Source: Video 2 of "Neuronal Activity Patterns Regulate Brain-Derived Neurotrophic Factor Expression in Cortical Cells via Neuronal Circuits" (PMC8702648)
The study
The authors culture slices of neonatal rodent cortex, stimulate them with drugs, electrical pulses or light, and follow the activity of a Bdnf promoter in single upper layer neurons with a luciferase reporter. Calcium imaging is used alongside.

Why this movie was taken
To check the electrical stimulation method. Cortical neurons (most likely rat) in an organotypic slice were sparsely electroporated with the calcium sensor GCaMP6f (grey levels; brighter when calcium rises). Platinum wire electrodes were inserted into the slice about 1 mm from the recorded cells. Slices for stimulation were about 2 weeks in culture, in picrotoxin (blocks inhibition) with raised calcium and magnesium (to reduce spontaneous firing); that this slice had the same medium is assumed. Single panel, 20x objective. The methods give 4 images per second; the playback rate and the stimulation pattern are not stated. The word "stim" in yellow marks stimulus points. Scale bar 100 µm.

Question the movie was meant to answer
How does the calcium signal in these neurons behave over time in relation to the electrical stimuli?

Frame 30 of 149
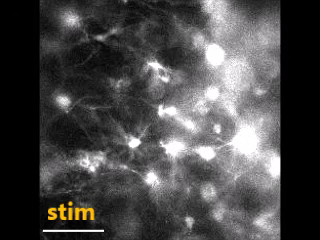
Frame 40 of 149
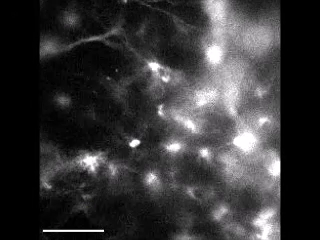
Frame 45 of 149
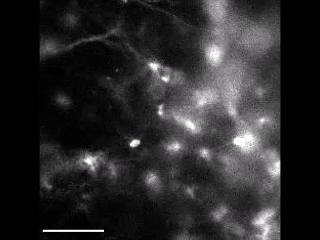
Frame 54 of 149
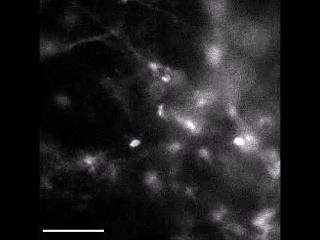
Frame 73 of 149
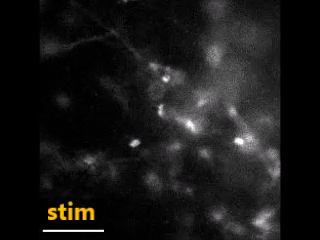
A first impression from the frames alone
A stable late-recruited group weakens with each stimulus while the leading neurons do not. Seen: at frames 28, 76 and 124 these structures stay flat while many somata fire. They brighten two to three frames later (by 30, 79 and 127). In the bushy and lower-right clusters the rise falls to about two thirds and then about half or less of the first (notes 13 and 19), while the left-hand somata respond more strongly after the first burst. Established: astrocytes can release stored calcium through IP3 receptors after neuronal glutamate release, and stores and receptors can be refractory for tens of seconds. Inference: this may be a glial readout of the burst that adapts at a 10 s interval. Late-firing neurons with depressing input remain possible. Selective fading argues against uniform bleaching.

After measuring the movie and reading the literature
Late-lighting structures fade more than early cells
In one cortical slice stimulated three times about 10 seconds apart, a second set of structures lights up about 0.7 to 1 second after the first neurons and mostly shrinks with each stimulus, while the early cells shrink much less; what these late structures are is untested.

Untested first: this movie has no cell marker, blocker or voltage record, so it cannot say what the late structures are or why they fade. It is also one slice with three stimuli, and the paper's other movie has no calcium signal.

What is seen is solid. Three evoked calcium bursts occur about 10 s apart. Timing every pixel splits the field into two groups that keep their order. After subtraction of local background light, the late components reach half height later than 0.5 s in every burst where they can be detected (32/32, 26/26, 18/18), against 1 of 21 early ones. The late group includes the bushy patch, a thick forked process with its cap-like cell, and broad domains at the right and top.

The late group also fades. At the third stimulus 32 of 36 late components are below 80% of their first amplitude, against 8 of 21 early ones. Choosing components on later bursts, which guards against favouring those that happened to be bright first, weakens this to 18 of 27 and 14 of 26, against 3 of 13 and 3 of 16 early. So the first reader's contrast holds as a difference of degree: 8 of 21 leaders weaken too, and saturated leaders cannot be judged. The two left-hand somata do grow. Components are image pieces and not proven separate cells.

Glia and late-recruited neurons are about equally likely. For glia: the fluffy, soma-less look, a promoter not specific to neurons, and the fact that only 2 of 21 unsaturated leaders step up when the late group switches on, while 16 are already falling. Against glia: the first late rise is nearly simultaneous across 400 µm, faster than the delays I read, one of those studies found no astrocyte response to brief interictal events, and the slower decay disappears after burst 1. A second neuronal volley weakened by synaptic depression fits these last points.

The source paper says neurons respond faithfully, and its area averages show nearly equal responses. Its Supplementary Figure 7B, however, plots a larger first response and a later second hump, blocked by glutamate antagonists, and a spontaneous trace in Figure S5 also has slower humps. Both favour the neuronal rival if those cells are neurons.

The nearest paper opened, PMC2854117, reports delayed astrocytes and secondarily recruited neurons in epileptiform slices. What remains is the shorter lag with stronger fading of the late group.

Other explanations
1. Late-recruited neurons (a second, polysynaptic volley with depressing recurrent input): about 45%. UNTESTED: no voltage record, no late-phase pharmacology in this movie.
FOR: near-synchronous step in burst 1; longer delay and smaller size after the first stimulus are what depression of recurrent drive predicts; disinhibited network. The paper's OGB-1 traces show a larger first evoked response and later a second hump 1-2 s after the first peak, abolished by AP-5 and DNQX (Fig. S7B, a check, read by eye), and peaks followed by slower humps in a spontaneously active cell (Fig. S5D). The paper calls these cells neurons, although dye loading does not exclude glia or neuropil light.
AGAINST: only 2 of 21 unsaturated leaders show the second step; late structures show no clear soma with dendrites.

2. Optical or display effect as the whole explanation (deep out-of-focus light, saturation, bleaching): about 10%.
FOR: widefield haze is strong at right and top; saturation hides leader changes; part of the late components are haze-like.
AGAINST: sharp late structures (forked process, bushy patch) survive local subtraction; bleaching should reduce both classes alike; a static bright bar does not jump at frame 30; no drift.

3. Defocused neuropil of axons excited by a late volley: a variant of rival 1, not separable here.

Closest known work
Nearest opened: PMC2854117 (passages). Slices with epileptiform discharges; most responding astrocytes rise 1.8 s after ictal onset, interictal events do not activate them; surrounding neurons are recruited secondarily. Same: a delayed second group after synchronous firing, glial or neuronal. Left as new: a lag under about 1.2 s after single stimuli, with fading of the late group at 10 s while most early cells hold; seen in one slice, identity unknown.
PMC8702648 (source, opened): same movie; Fig. S7B has a larger first response and a later hump; no separation of structures.
PMC7378834 (passages): cortical astrocytes respond several seconds after sensory input, reproducibly on repeats. Same: delay. Differs: slower, not fading.
PMC12440239 (passages): directly light-driven astrocytes fade over repeats only with long duty cycles, 100 s period. Same: fading. Differs: directly driven.
PMC4397926 (passages): CAG-GCaMP in rat astrocytes and neurons, including slice cultures. Feasibility only.
PMC7669619 (passages): a neuron class with delayed, small, subthreshold responses to epileptiform discharges. Same: class difference in a disinhibited slice. Differs: no spiking.
PMC4446271 (abstract only): reverberating bursts after single stimuli governed by synaptic depression and facilitation; supports rival 1.
PMC5908897 and PMC5360724 (passages): background; variable delays of evoked astrocyte responses.

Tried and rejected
Uniform bleaching and drift. Global illumination or gain step at frame 30 (static bar flat). Regression to the mean from selecting on burst 1: fading survives reselection but drops to 18/27 and 14/26. Travelling wave: late t50 in burst 2 had little relation to position when selected on burst 1 (Spearman 0.17, -0.01), though 0.43 with y when selected on burst 3, so a weak gradient is not excluded. Slower decay as a glial signature: present in burst 1 only. Second volley visible in leaders: 2 of 21. Ten literature searches found no paper combining the short lag with selective fading at 10 s; the index is limited to open titles and abstracts.

